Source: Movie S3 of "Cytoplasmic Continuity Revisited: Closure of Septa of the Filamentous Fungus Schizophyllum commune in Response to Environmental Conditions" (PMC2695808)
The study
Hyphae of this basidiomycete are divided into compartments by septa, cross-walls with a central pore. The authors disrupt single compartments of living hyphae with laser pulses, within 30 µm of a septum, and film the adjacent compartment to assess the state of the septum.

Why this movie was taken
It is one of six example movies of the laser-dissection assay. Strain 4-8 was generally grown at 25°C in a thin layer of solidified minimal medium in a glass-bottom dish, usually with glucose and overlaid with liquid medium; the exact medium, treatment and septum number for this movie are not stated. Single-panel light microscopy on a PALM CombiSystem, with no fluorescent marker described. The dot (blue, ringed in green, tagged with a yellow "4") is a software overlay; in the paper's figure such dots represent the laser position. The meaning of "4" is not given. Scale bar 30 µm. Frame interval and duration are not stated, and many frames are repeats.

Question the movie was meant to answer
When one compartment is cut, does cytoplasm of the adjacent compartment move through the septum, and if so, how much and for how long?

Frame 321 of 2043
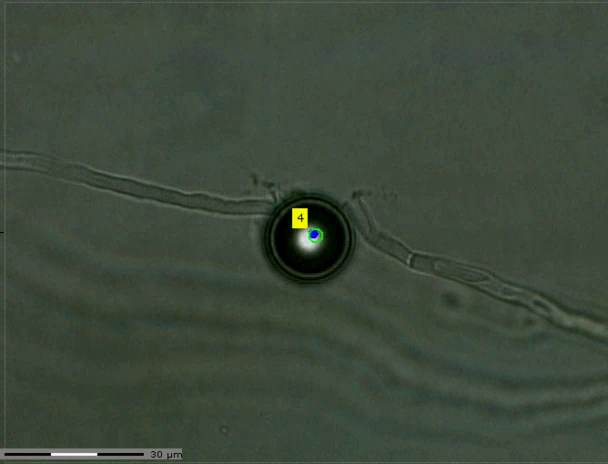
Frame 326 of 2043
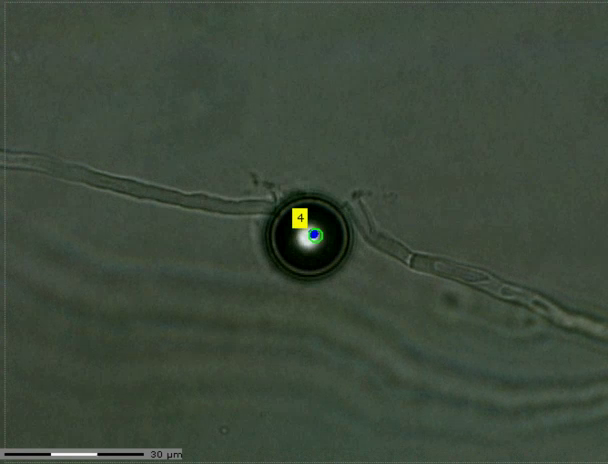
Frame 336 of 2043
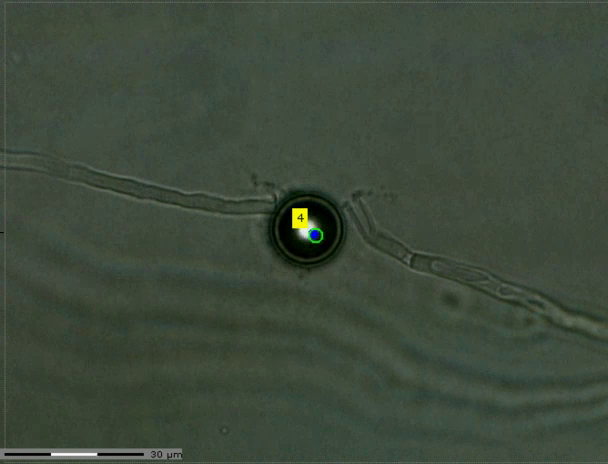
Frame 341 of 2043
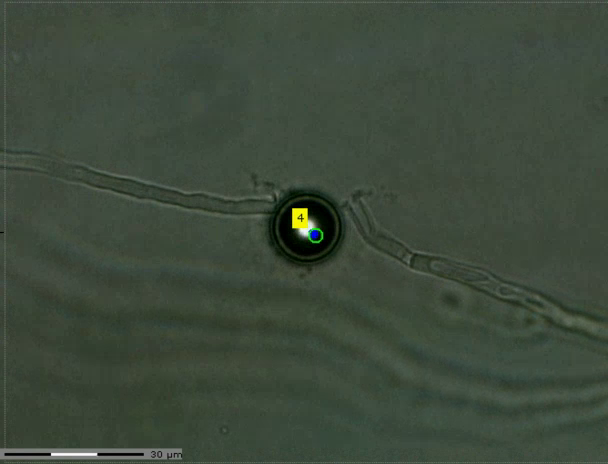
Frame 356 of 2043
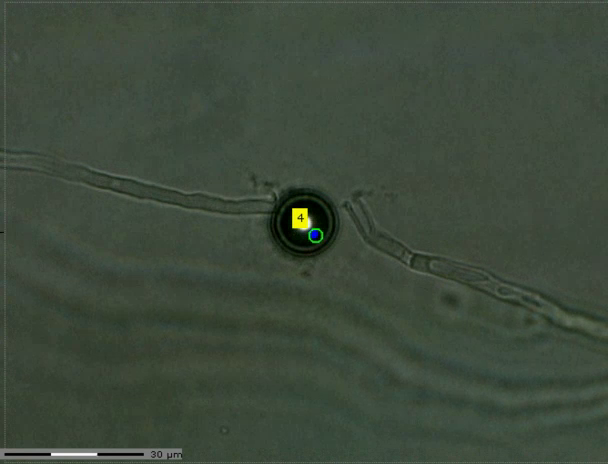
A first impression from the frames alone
One wound, opposite outcomes: one side streams for about 800 frames while the other retains its contents. Seen: from just after the cut, granules and clear bodies in the far stump move in file toward the wound at about 0.5 µm per frame. They slow after about 700 and stall near 1120. Contents behind the tested septum shift only 1.5 µm. Only about 60 µm of far stump is visible, yet the recorded speeds imply well over 200 µm of column displacement. Established: an opened compartment loses its own turgor. Inference: the drive comes from outside the field, most simply a pressurised neighbour pushing through a conducting septum, so two septa near one wound may have been in different states at the same moment. The assay scores one septum per cut. This movie hints that a paired readout, with each hypha as its own control, is possible.

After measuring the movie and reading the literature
Cut fungal thread drains long from one side
After a laser cut, the open far piece of one fungal thread kept pouring its contents out for about 800 frames while the compartment behind the nearby cross-wall lost little, and this may be no more than slow emptying of the opened compartment, since no second cross-wall was filmed.

A hypha is a pressurised tube divided by cross-walls with a pore. In Movie S3 a laser opens one compartment. The first reader saw contents stream for about 800 frames from the far stump while the compartment behind the tested septum kept its contents, and proposed two septa in different states. The deciding test could not be run: the far end of the stump is never filmed.

The streaming is real in this one hypha. Nothing moves before the cut; afterwards granules and clear bodies run in file to the wound, at about 0.75-0.9 µm per frame at first, 0.3-0.5 until frame 720, 0.05-0.1 until 1120, then essentially stop. The sum is roughly 250 µm, four times the visible stump, so material entered from outside the field. Behind the tested septum the nearest vacuole front moved 1.3 µm toward the septum and back; deeper bodies moved 4-6 µm, and the bubble frames may hide a further jump. The paper calls this septum open but quickly closed. The contrast is therefore brief against long leaking, not shut against open.

The two-septa reading cannot be settled. The line-like features in the far stump vanish with the flow and are vacuole edges. Of five other movies, S1 alone is informative: its tested side reads zero in nine of nine windows, while its far stump streams for about 400 frames. The operator then pans along it for about 185 µm, past two branches, to a tip, and I recognise no cross-wall in the main axis, though focus varies and one could be missed. The other four read zero, but so did a side captioned as spilling, so they count neither way. I favour slow emptying of the opened compartment (about 60%) over flow through a conducting far septum (about 30%).

Some measurements count against my reading. Most far-stump segments narrowed at once and then stayed flat, so visible recoil cannot sustain the flow; the segment beside the wound did not narrow at all. Off-screen emptying or water uptake must be added, and neither was tested. The stall could be packing at the wound, but flow quickens just before it stops, so the cause is open.

The source paper reports that cut compartments spill, and that the first septum is always open in glucose medium and generally slower to close than later ones. Unequal sides would be expected from a cut in compartment 2. The group's later paper measured vacuole translocation after cuts and proposed vacuoles blocking the opening. The paired readout is a sensible experiment to try. What is secure here is ordinary.

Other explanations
1. A pressurised neighbour pushing through a conducting far septum (about 30%). For: displacement exceeds the visible stump, visible recoil is over early, and the paper finds 45 of 45 first septa open and generally slower to close, while 25 of 53 second septa are open and close quickly, so a cut in compartment 2 would naturally give this. Against: 0 far septa seen in S3, and S1 streams with none recognised.
2. Bubble suction or pushing (under 3%): the bubble is gone by about frame 525, yet flow continues to 1120.
3. Stage drift or focus artefact (under 2%): walls stay still while contents move.
4. Why it stalls: far-septum closure or granules packing at the wound. For packing: the last granules pile up near the mouth and wall spacing grows as flow slows. Against: flow speeds up again at about frames 1050-1110 just before stopping, and the width change is only one to two times the control drift. About even; not resolved.

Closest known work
Nearest: PMC2695808 (opened, source): same assay, strain and movies; spilling of the cut compartment and position-dependent septum state. Left as new: only far-stump kinetics in one hypha; one septum is scored per cut in the paper.
PMC7138781 (opened, passages only): S. commune, P. chrysogenum and R. stolonifer cut in compartment 2. Vacuole translocation after cutting was recorded to compute lost volume; the apical septum of all dissected S. commune hyphae was open; cytoplasm loss 13% in S. commune and 27% in aseptate R. stolonifer; vacuoles blocking the opening are proposed to limit loss. Same: bulk flow to a wound that can stop without septa. Differs: no paired readout of both sides of one cut in the passages read.
PMC5519613 (opened, passages only): A. niger compartment dissection and Woronin bodies; growth, not flow, on either side.
PMC10023807, PMC5656841, PMC6972715 (search abstracts only): septal plugging and heterogeneity in ascomycetes.

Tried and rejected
Septum inside the visible far stump: rejected, the line-like features at x about 80-100 disappear with the flow. Drift, repeats or splices as cause: rejected. Width of the tested compartment, and of its opened stump before the cut, as a turgor readout: the detector jumped between wall and vacuole edges or failed, so no pre/post value is usable. Stitching of S1 first failed with an error and was redone with FFT shifts, which gave vertical travel only. Cross-correlation on S2, S4, S5 and S6 returned zero even on the S5 tested side captioned as spilling, so it locks onto static pattern and is not used as a negative. Several S1 far-stump windows also had low correlation (0.11-0.23), so no total displacement is claimed for S1.

